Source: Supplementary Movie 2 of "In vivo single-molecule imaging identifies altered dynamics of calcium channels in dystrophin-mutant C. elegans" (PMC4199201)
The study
The authors image membrane proteins one molecule at a time in living adult C. elegans. The protein is fused to a dark, incomplete GFP (split-GFP), which becomes fluorescent when it binds an injected synthetic peptide (M3) carrying the missing strand. The injected peptide does not activate split-GFP inside cells.

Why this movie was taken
It tests the method on CD4-split-GFP, a transmembrane protein expressed under the muscle-specific myo-3 promoter. A live anaesthetised worm, microinjected with a low dose of M3, is filmed at the surface membrane (sarcolemma) of a body-wall muscle cell with an inclined 488 nm laser sheet (HILO). The signal is activated GFP, in grey. Left: raw data. Right: the same view with trajectories from tracking software in green. 100 ms per frame on acquisition, played back at video rate; 170 frames in the file, no printed clock. Scale bar 5 µm. The anaesthetic for this worm is not stated.

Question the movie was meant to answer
Can individual CD4-split-GFP molecules be detected and followed at the muscle surface in a live worm, and if so, how do they behave over time?

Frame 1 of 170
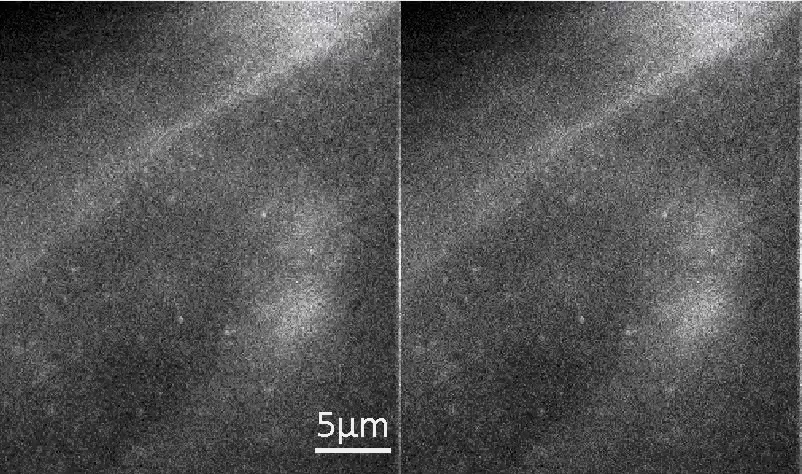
The body-wall muscle cells of C. elegans are flat and obliquely striated. They lie under the cuticle and hypodermis, where dense bodies and M-lines anchor their contractile lattice through the sarcolemma to the basement membrane. Here the myo-3 promoter makes these cells carry CD4-split-GFP, a transmembrane protein that comes from vertebrate immune cells and so probably has few dedicated partners in worm muscle. Because injected M3 does not activate split-GFP inside cells, a CD4 molecule should light up only if its tag is exposed at the cell surface. The low dose leaves most copies dark. The experiment asks whether the few lit molecules can be followed, and whether they diffuse freely, stay confined or stop before they bleach.

At the start, activation is already sparse: a handful of faint, diffraction-sized spots lie well apart on the sarcolemma, as expected for single CD4 molecules, though one frame cannot show one-step bleaching or exclude small clusters. No trajectories are drawn yet, so mobility is unknown. The diffuse bright patches are probably out-of-focus tissue autofluorescence, perhaps from the gut, rather than concentrated CD4. The oblique bright band may be the muscle's edge or neighbouring tissue, and this frame does not settle which.

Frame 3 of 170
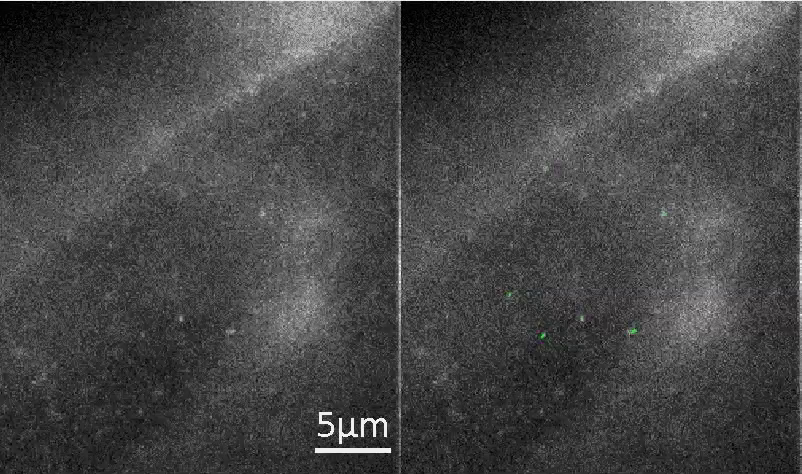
Some CD4 molecules are barely moving on the sarcolemma. Across about 0.2 s of acquisition, two compact spots, one of them near the upper diffuse patch, stay within roughly 0.2 µm of where they began. A transmembrane protein diffusing freely at 0.1–1 µm²/s, a typical range in other cells, would average about 0.3–0.9 µm. These copies are therefore probably slow or briefly held, perhaps by the cortical cytoskeleton or crowding near attachment sites, though two steps cannot separate that from chance. Their persistence argues against freely diffusing M3, which would blur, and shows that the worm is nearly still.

A third spot, beside the lower patch, stays nearby but looks elongated, so it could be one molecule moving during the exposure or two close together. Four very short trajectories have appeared, too short to classify motion. Several fainter spots are not found again, and movement, blinking, bleaching or noise could each explain that.

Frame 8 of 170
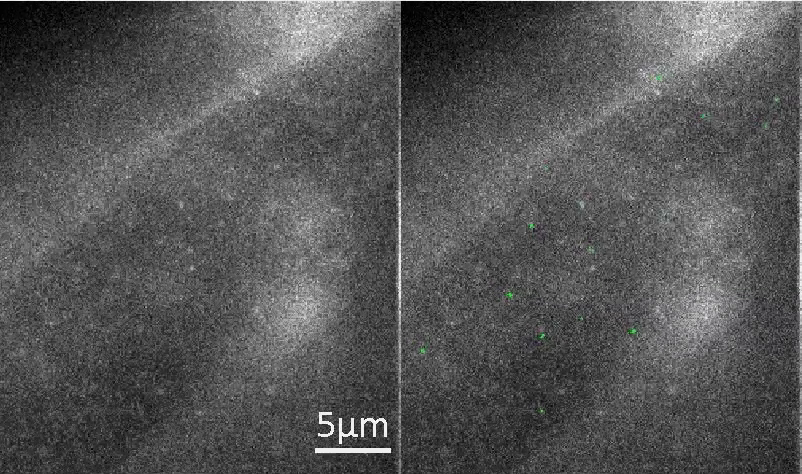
Individual CD4 molecules are going dark and lighting up independently on the sarcolemma, so the visible set is turning over within half a second. The three spots noted earlier are lost one after another over about 0.3 s, with the one by the upper patch lasting longest. Because they vanish separately while the tissue pattern holds still, bleaching, blinking or escape explains this better than a focus shift or contraction.

Meanwhile, two spots in the central membrane become visible within about 0.2 s and persist for roughly 0.3 s, each staying within about 0.2 µm. They strengthen the case for a slow or confined CD4 population. Their appearance could reflect recovery from a dark state, entry into focus or fresh M3 activation. Along the oblique band, spots appear about 1 µm apart in successive frames, which could be one mobile CD4 or different molecules. More trajectories are now drawn, but some remain after their spots vanish, so they count past detections rather than lit molecules.

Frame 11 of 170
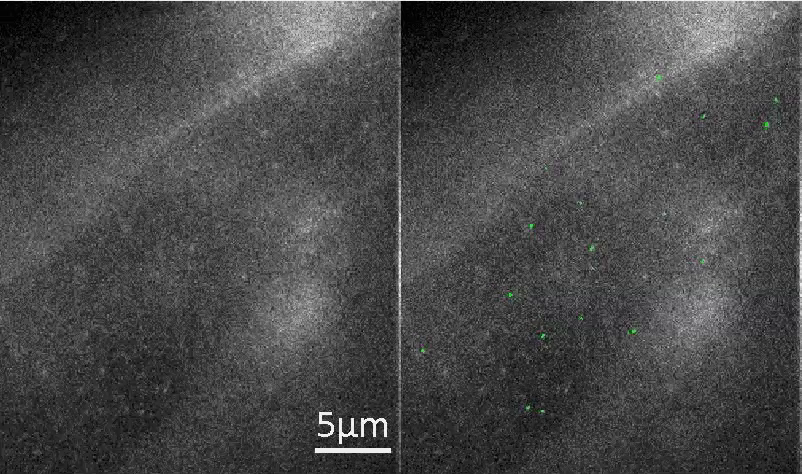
CD4 turnover continues, with lit molecules lasting only a few tenths of a second and mostly staying in place. In the central membrane, one copy holds within about 0.2 µm while it fades, and its neighbours are lost. Toward the near end of the muscle, two spots just under 1 µm apart keep their spacing for about 0.2 s. They are probably separate molecules, each slow or briefly confined, since free diffusion would tend to change the gap.

A compact spot shines at the upper diffuse patch for about 0.2 s, then becomes hard to separate from the background. It could be an earlier copy recovering from a dark state or a newly activated one. Along the oblique band, the brightest spot shifts by more than 1 µm in one frame, then is lost. A single molecule would need a diffusion coefficient of several µm²/s, fast for a transmembrane protein, so different molecules now seem more likely. Tissue landmarks stay put, so contraction does not explain these losses.

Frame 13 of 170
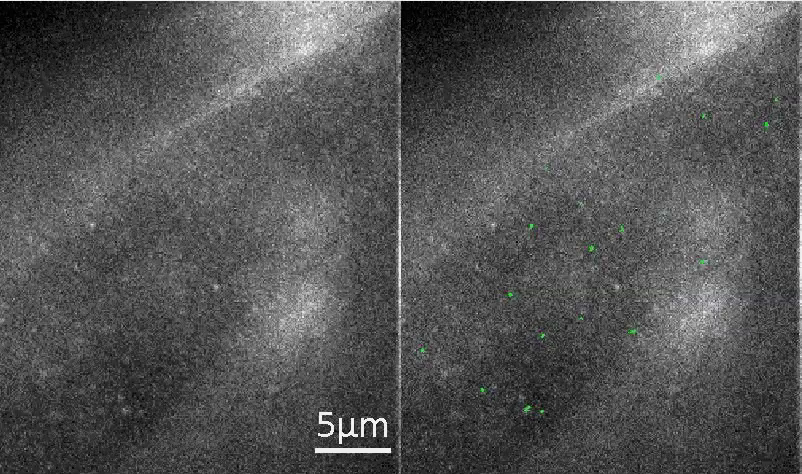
One CD4-split-GFP copy switches on and dims without leaving its place, which strengthens the slow or confined reading. In the central membrane beside the lower patch, a spot much brighter than its neighbours appears within one 0.1 s exposure. One frame later it is much dimmer but has moved only about 0.1 µm. It may be a single molecule that bleached or blinked partway through the second exposure. A small cluster losing some of its emitters, or a molecule shifting slightly out of the sheet, would look similar, and two frames cannot show single-step bleaching.

Other copies are briefer. A spot on the oblique band is lost after one frame, and another appears between the band and the central membrane, too far away to be plausibly the same molecule. Toward the near end of the muscle, one of the earlier pair's sites is still lit, so a CD4 copy has probably stayed or recovered there. The tracker has not yet drawn the brightest copy, so its marks undercount new arrivals as well as outlasting lost ones.

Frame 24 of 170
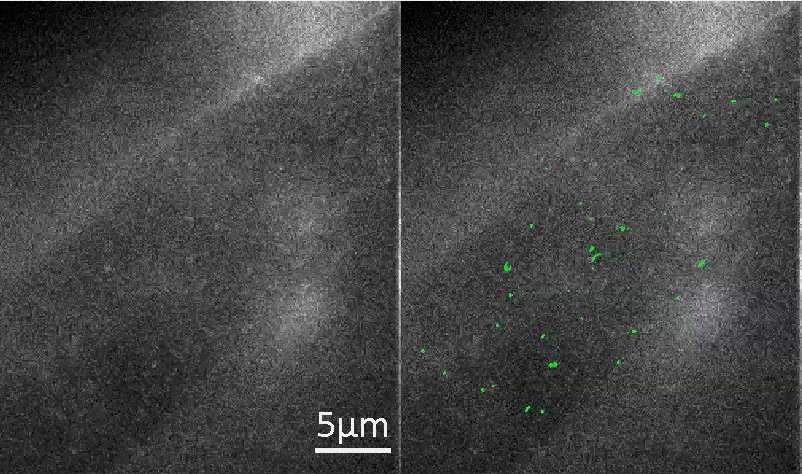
Some CD4 copies now stay in place long enough to be held, not just caught between steps. Just beyond the lower patch, a bright copy stays within about 0.2 µm for roughly 0.5 s. Its light keeps nearly level over the last five exposures, then falls to background within one. That step fits a single GFP bleaching or blinking. In the central membrane toward the oblique band, a fainter spot recurs at one site over about 0.9 s, with displacements well under 1 µm. Diffusion at 1 µm²/s would average nearly 2 µm, so this copy is probably slow or confined, unless different molecules visit the site.

Light also returns at sites tracked earlier, once between the two diffuse patches and once on the band. Blinking CD4 held in place could explain this, as could a membrane site that traps successive copies. A longer trace in the central membrane spans perhaps 0.6 µm, so mobility probably varies between molecules.

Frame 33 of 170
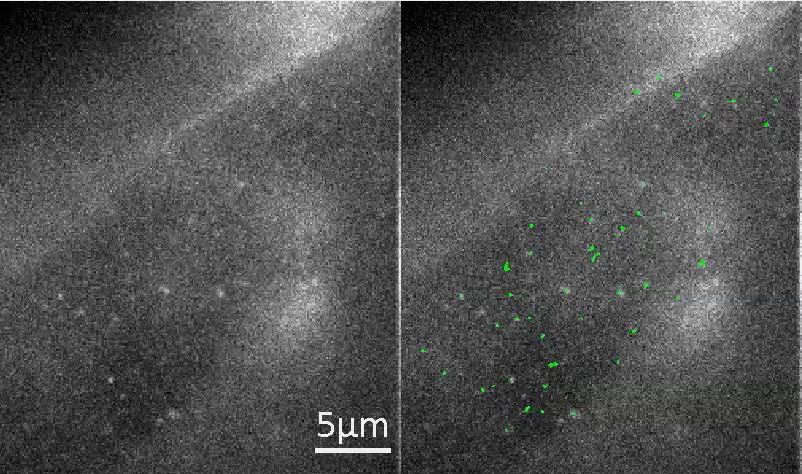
Many CD4 copies become visible across the muscle surface within about half a second, after few could be made out. Compact spots light up at sites microns apart, several of them in the same 0.1 s exposure, and the number detected rises from about 5 per exposure to between 10 and 16. The tissue glow keeps its place and the oblique band its width, so nothing shows the sarcolemma moving into the focal sheet, though a very small axial shift cannot be excluded. Copies that blink or bind M3 independently would sometimes bunch this closely by chance.

Once visible, most bright copies stay put. One beside the lower patch and another far across the membrane each stay within roughly 0.2 µm for about 0.4 s, whereas diffusion at 0.1–1 µm²/s would average 0.4–1.3 µm. Near the upper patch, one of two neighbouring spots is lost while the other stays. That selective loss favours bleaching, blinking or escape of single molecules. New spots also appear in the central membrane and toward the near end, so turnover continues.

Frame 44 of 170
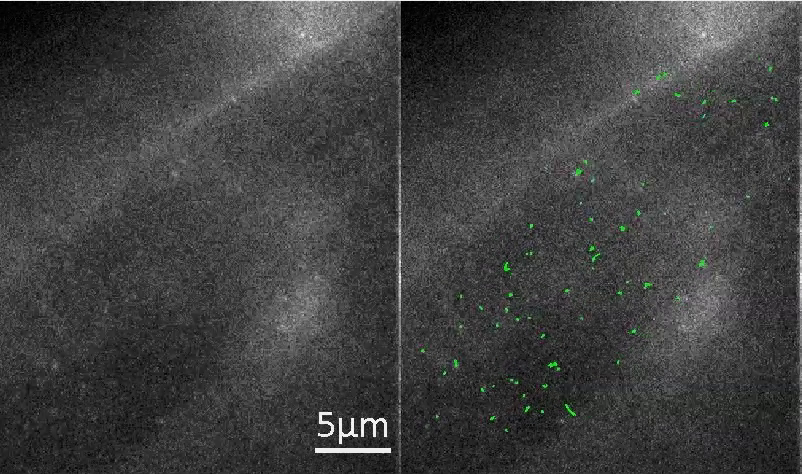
Held and mobile CD4 copies now appear on the same muscle surface. Near the upper patch, a copy already lit at the last note stays at one site for about 0.8 s with no measurable drift, then is lost. Even at 0.1 µm²/s it would have averaged about 0.6 µm, so it is probably trapped or very slow. Toward the near end, another copy travels roughly 0.8 µm within about 0.3 s while the tissue stays still. That is compatible with diffusion near 0.5 µm²/s, although one short path cannot give a reliable coefficient. Spots appear farther along the same heading over the next half second, so it may keep travelling, but the gaps leave room for other molecules.

Turnover continues: a very bright spot lights in the central membrane and is gone within 0.2 s, while a close pair appears near the oblique band and lasts about 0.4 s. By the end, few copies remain visible. The diffuse patches also look dimmer in the last exposure, but tissue glow and noise dim in proportion, as they would if each frame is displayed on its own brightness scale, so this is not a change in the muscle. The growing number of tracks records successive detections, not a rising number of lit molecules.

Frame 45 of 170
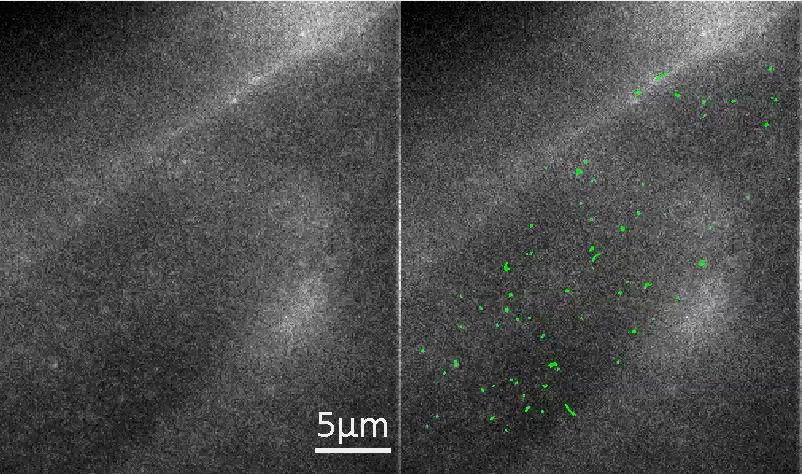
CD4 on the muscle changes only slightly in this 0.1 s step. The band, patches and surrounding tissue all look brighter, but the noise rises in proportion, so the display scale has changed and neither bleaching nor recovery is needed to explain it. The band and patches keep their positions.

Against that shared change, individual CD4 copies still differ. On the band, one spot stands out more clearly at the site it already occupied, and an elongated spot becomes distinct about 2 µm along it. These may be CD4 copies lighting up or brightening, although the band's own glow makes that uncertain. Toward the near end, a copy stays within about 0.1 µm, consistent with slow motion but too brief to prove holding. The close pair near the band is no longer clear; bleaching, blinking or movement could explain its loss.

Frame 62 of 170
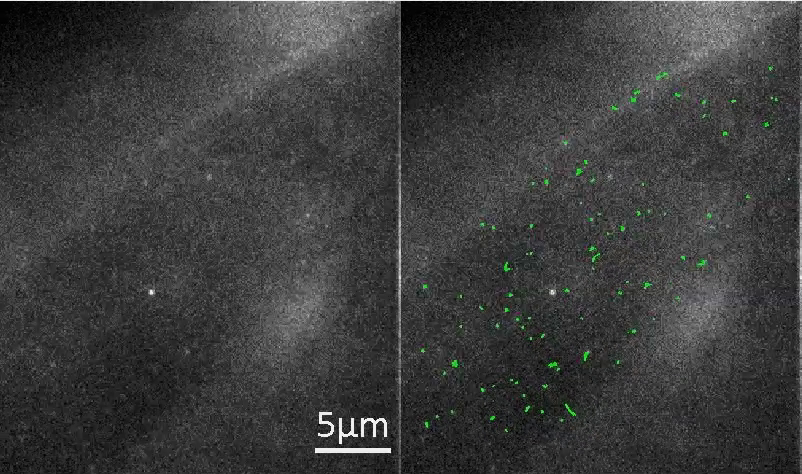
CD4-split-GFP copies are being held at fixed membrane sites, and some probably blink there. The longest hold so far lies toward the near end, where a copy already lit at the last note flickers within about 0.3 µm for 1.7 s. Even at 0.1 µm²/s, free diffusion would average about 0.8 µm. In the central membrane, two spots about 3 µm apart become clear and each stay within roughly 0.1 µm for 0.6 s. At the upper patch, light comes and goes at one site over about 1.4 s, including now. A trapped, blinking CD4 explains this more simply than repeated visits by different copies, though both remain possible. Just below that site, two copies over 1 µm apart overlap in time; one is then lost while the other stays lit, so their emission ends independently.

A slower kind of motion also appears: toward the near end, one copy creeps steadily over about 0.65 µm in a second, which a loosely held or slowly diffusing CD4 could do.

In the central membrane, a bright copy stays near one site for about half a second. The still brighter spot now visible lights over 1 µm away while the first can still be seen, so they are two emitters and not one that jumped. The tissue looks dim again only because the frame is scaled to this very bright spot.

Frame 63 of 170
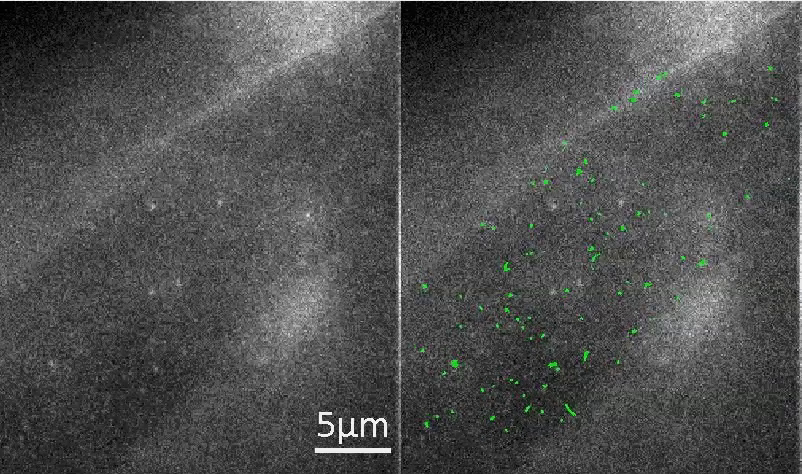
The brightest CD4-split-GFP signal loses about two thirds of its light within one 0.1 s step and keeps its site. In the central membrane toward the muscle's near end, it leaves a fainter spot in exactly the same place. This fits a single GFP bleaching or blinking partway through the exposure, or a small cluster losing some emitters, and its unusual brightness beforehand makes a cluster worth considering. A second faint spot is lit about 1.8 µm away, close to where the earlier neighbour was last seen, so two separate emitters occupy this area.

The oblique band and patches look brighter at the same moment, but with that spot dimmed the display stretches the rest of the frame, tissue glow and noise alike. Two spots about 4.5 µm apart in the central membrane rise above even that change, so these copies have newly lit. The copy at the upper patch keeps its site and nearly the same brightness against the tissue, consistent with its being held.

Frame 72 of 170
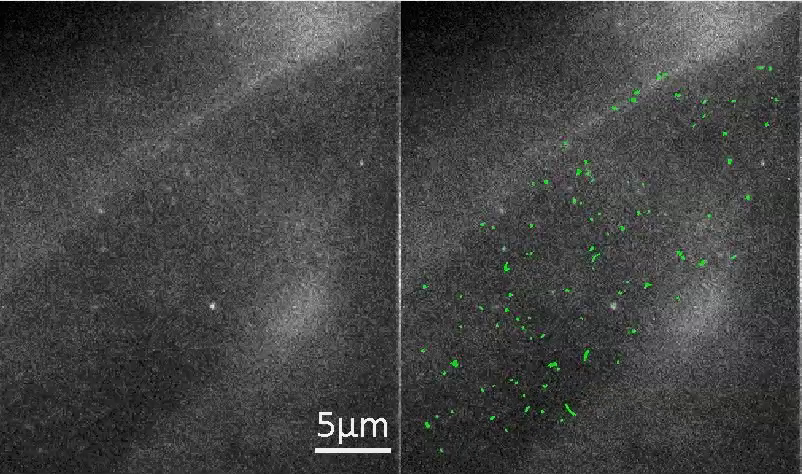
The CD4-split-GFP copies visible at the last note give way to a new set within about 0.9 s, and the clearest newcomer moves little. In the central membrane near the lower patch, it stays within about 0.3 µm for 0.3 s. Diffusion at 1 µm²/s would average about 1.1 µm, but 0.1 µm²/s would give much the same displacement as seen, so this copy is slow without necessarily being tethered. In the last exposure it shines nearly twice as brightly against the tissue as before, perhaps because a partly dark molecule stayed on throughout or a second one joined it.

Another copy, between the two patches, keeps its place for about 0.2 s, then is lost within one exposure while the first stays lit. This selective loss favours bleaching, blinking or local escape from the sheet. A bright spot nearer the oblique band is gone after about 0.3 s, so lit times vary widely.

Toward the near end, the faint spot left after the sharp dimming outlasts its neighbour, then is lost too. Their separate endings strengthen the reading that two emitters occupied that area.

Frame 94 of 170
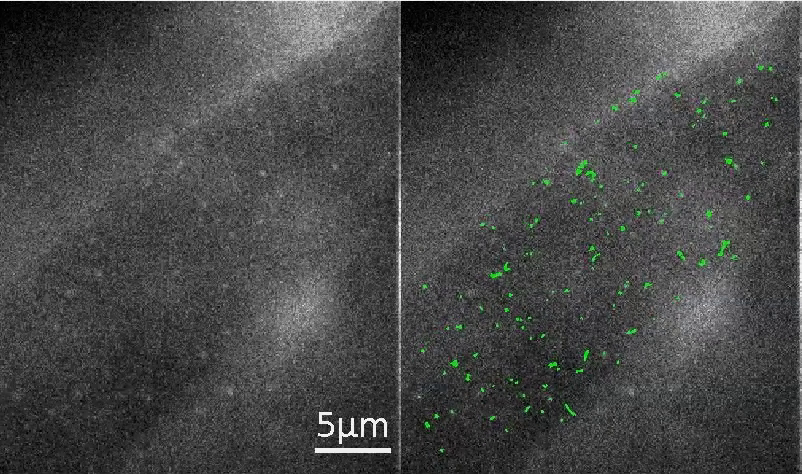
Most clear CD4-split-GFP copies are held, several for a second or more, while a few probably wander. Beside the lower patch, a faint copy stays at one site for about 1.7 s without measurable drift, where even 0.1 µm²/s would average about 0.8 µm. Beyond the upper patch, another goes dark for single exposures and returns to the same site over about a second, as a trapped, blinking molecule would. Beside the brighter end of the oblique band, a third keeps its place for about 0.9 s. In the central membrane, a bright copy does not measurably move for 0.8 s, then drops to background within one exposure, as one bleaching or blinking GFP should. By contrast, a new trace between the two patches reaches roughly 1.2 µm within about a second. It is probably a mobile CD4, but the tracker could have linked different molecules over the patch's glow.

Nearer the band, two bright copies about 0.9 µm apart light up in the central membrane. One is lost within a single exposure after about half a second. The other drops to about a third of its light and flickers near its site, so the two end independently. The band keeps its width as its glow fades, so bleaching of the tissue glow explains its softer look better than a depth shift.

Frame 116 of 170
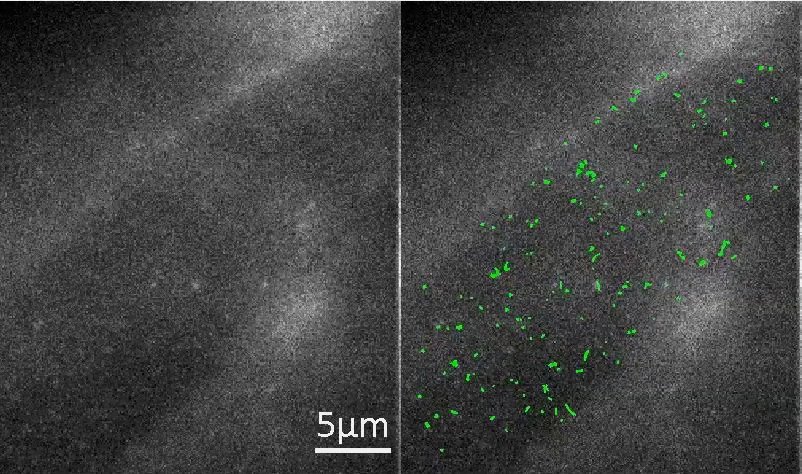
CD4-split-GFP copies on the central membrane near the lower patch are now moving to different degrees. The one nearest the patch stays within about 0.1 µm for 0.3 s, as a held molecule would. Another, more than 4 µm farther into the membrane, shifts 0.2–0.5 µm between exposures for 0.4 s, yet ends within about 0.4 µm of where it started. That suits a molecule diffusing at a few tenths of a µm²/s inside a small area. A third, about 2.8 µm beyond it, lies within 0.5 µm of a spot seen 0.6 s earlier, so it may be one slow copy that went dark in between. The second and third carry short traces elongated in the same direction. They were laid down about 0.3 s apart, and the tissue does not measurably shift, so the molecules themselves probably moved; two short traces may align by chance.

Earlier, a very bright copy lights in the central membrane below the lower patch and stays within about 0.1 µm for 0.8 s, dimming and partly recovering in place before it is lost. Blinking of one trapped CD4 would explain this. The upper patch turns granular, perhaps from CD4 copies lighting over it, since the band keeps its width and gives no sign of a depth change. Other spots come and go separately, so turnover continues.

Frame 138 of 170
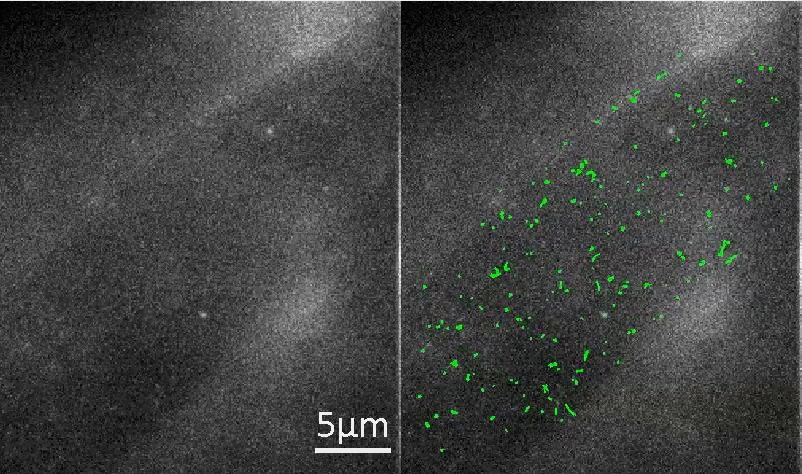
One bright CD4-split-GFP copy gives the clearest case of holding so far. Beside the lower patch, it shines at one site for about 1.2 s within roughly 0.1 µm, whereas diffusion at even 0.1 µm²/s would average about 0.7 µm. Its brightness changes little while its place does not, so it is probably one molecule trapped or tightly confined. A fainter copy, in the membrane far from the patches, also recurs at one site for about 1.4 s with as little drift. A few can be held at once on the same surface, which a general stillness of the worm would not explain, because others nearby do move.

Early in the interval, several CD4 spots light up along the membrane below the oblique band. One of them persists for over a second while drifting about 0.35 µm; others are gone within 0.5 s. Below the band's brighter end, another copy holds for about 0.8 s, then fades; the bright spot now lit lies about 0.7 µm away. It could be the same CD4 after moving while dark, or a neighbour. These separate endings beside the long-lived copies show that turnover remains molecule by molecule.

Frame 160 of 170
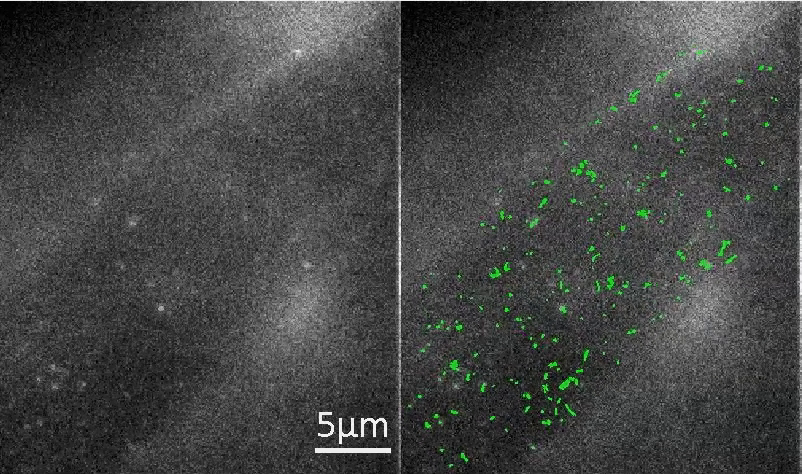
One CD4-split-GFP copy is probably tethered, in one of the longer holds of the movie so far. At the brighter end of the oblique band, a spot stays at one site over about 1.7 s with no more than roughly 0.1–0.2 µm of drift, whereas diffusion at 0.1 µm²/s would average about 0.8 µm. Successive visitors to one trap could look similar.

The held copy at the last note vanishes within one exposure about 0.2 s into this interval. After two dark exposures, a brighter spot lights about 1 µm away; it may have been released and caught again, or a neighbour lit up. That spot stays put, goes dark for one exposure and returns dimmer at the same place before it is lost, as a blinking held molecule would. A second copy, about 0.8 µm from it and lit at the same time, drifts about half a micron in a second before it too disappears, fitting slow motion rather than tight trapping.

Farther from the lower patch, another copy lights and stays within about 0.4 µm for a full second, still shining at the end. Several faint spots also light toward the near end, so the supply of visible copies has not run out.

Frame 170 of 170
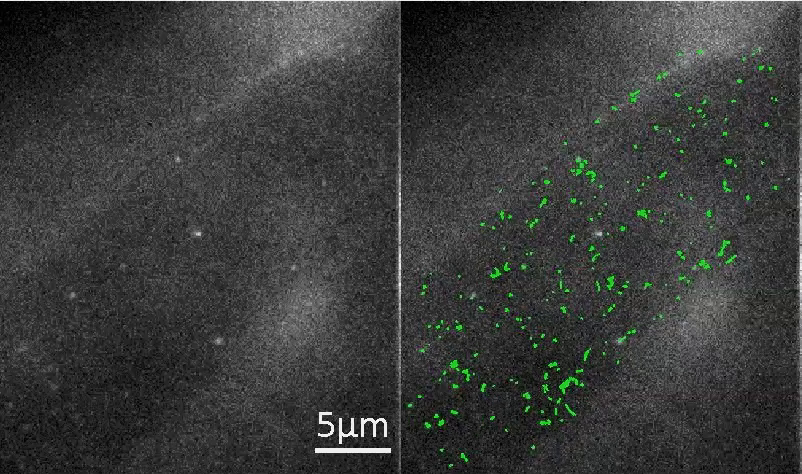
Lit CD4-split-GFP copies keep replacing one another, and the movie ends with several resolvable ones held. In the central membrane, the steady spot stays bright for another 0.3 s, then drops to background within one exposure. A spot about 3 µm away lights in that same step. A jump that far would need a diffusion coefficient above 20 µm²/s, so these are different molecules; the second is lost in turn about half a second later. The faint cluster toward the near end also fades.

A new set follows. Two copies, one near the band and one deeper in the central membrane, stay within about 0.1–0.2 µm for the last 0.3 s, whereas diffusion at 1 µm²/s would average about 1.1 µm. Farther toward the near end, two copies about 2 µm apart behave differently: one keeps its place and is lost, while the other shifts about 0.45 µm in 0.2 s and is still lit. The probably tethered copy at the band's brighter end remains detectable at its site to the last frame, somewhat dimmer.

Single CD4 copies can therefore be followed in a live worm, but mostly briefly. The sample favours slow molecules, because fast ones blur within a 0.1 s exposure, so the held fraction may be overestimated.

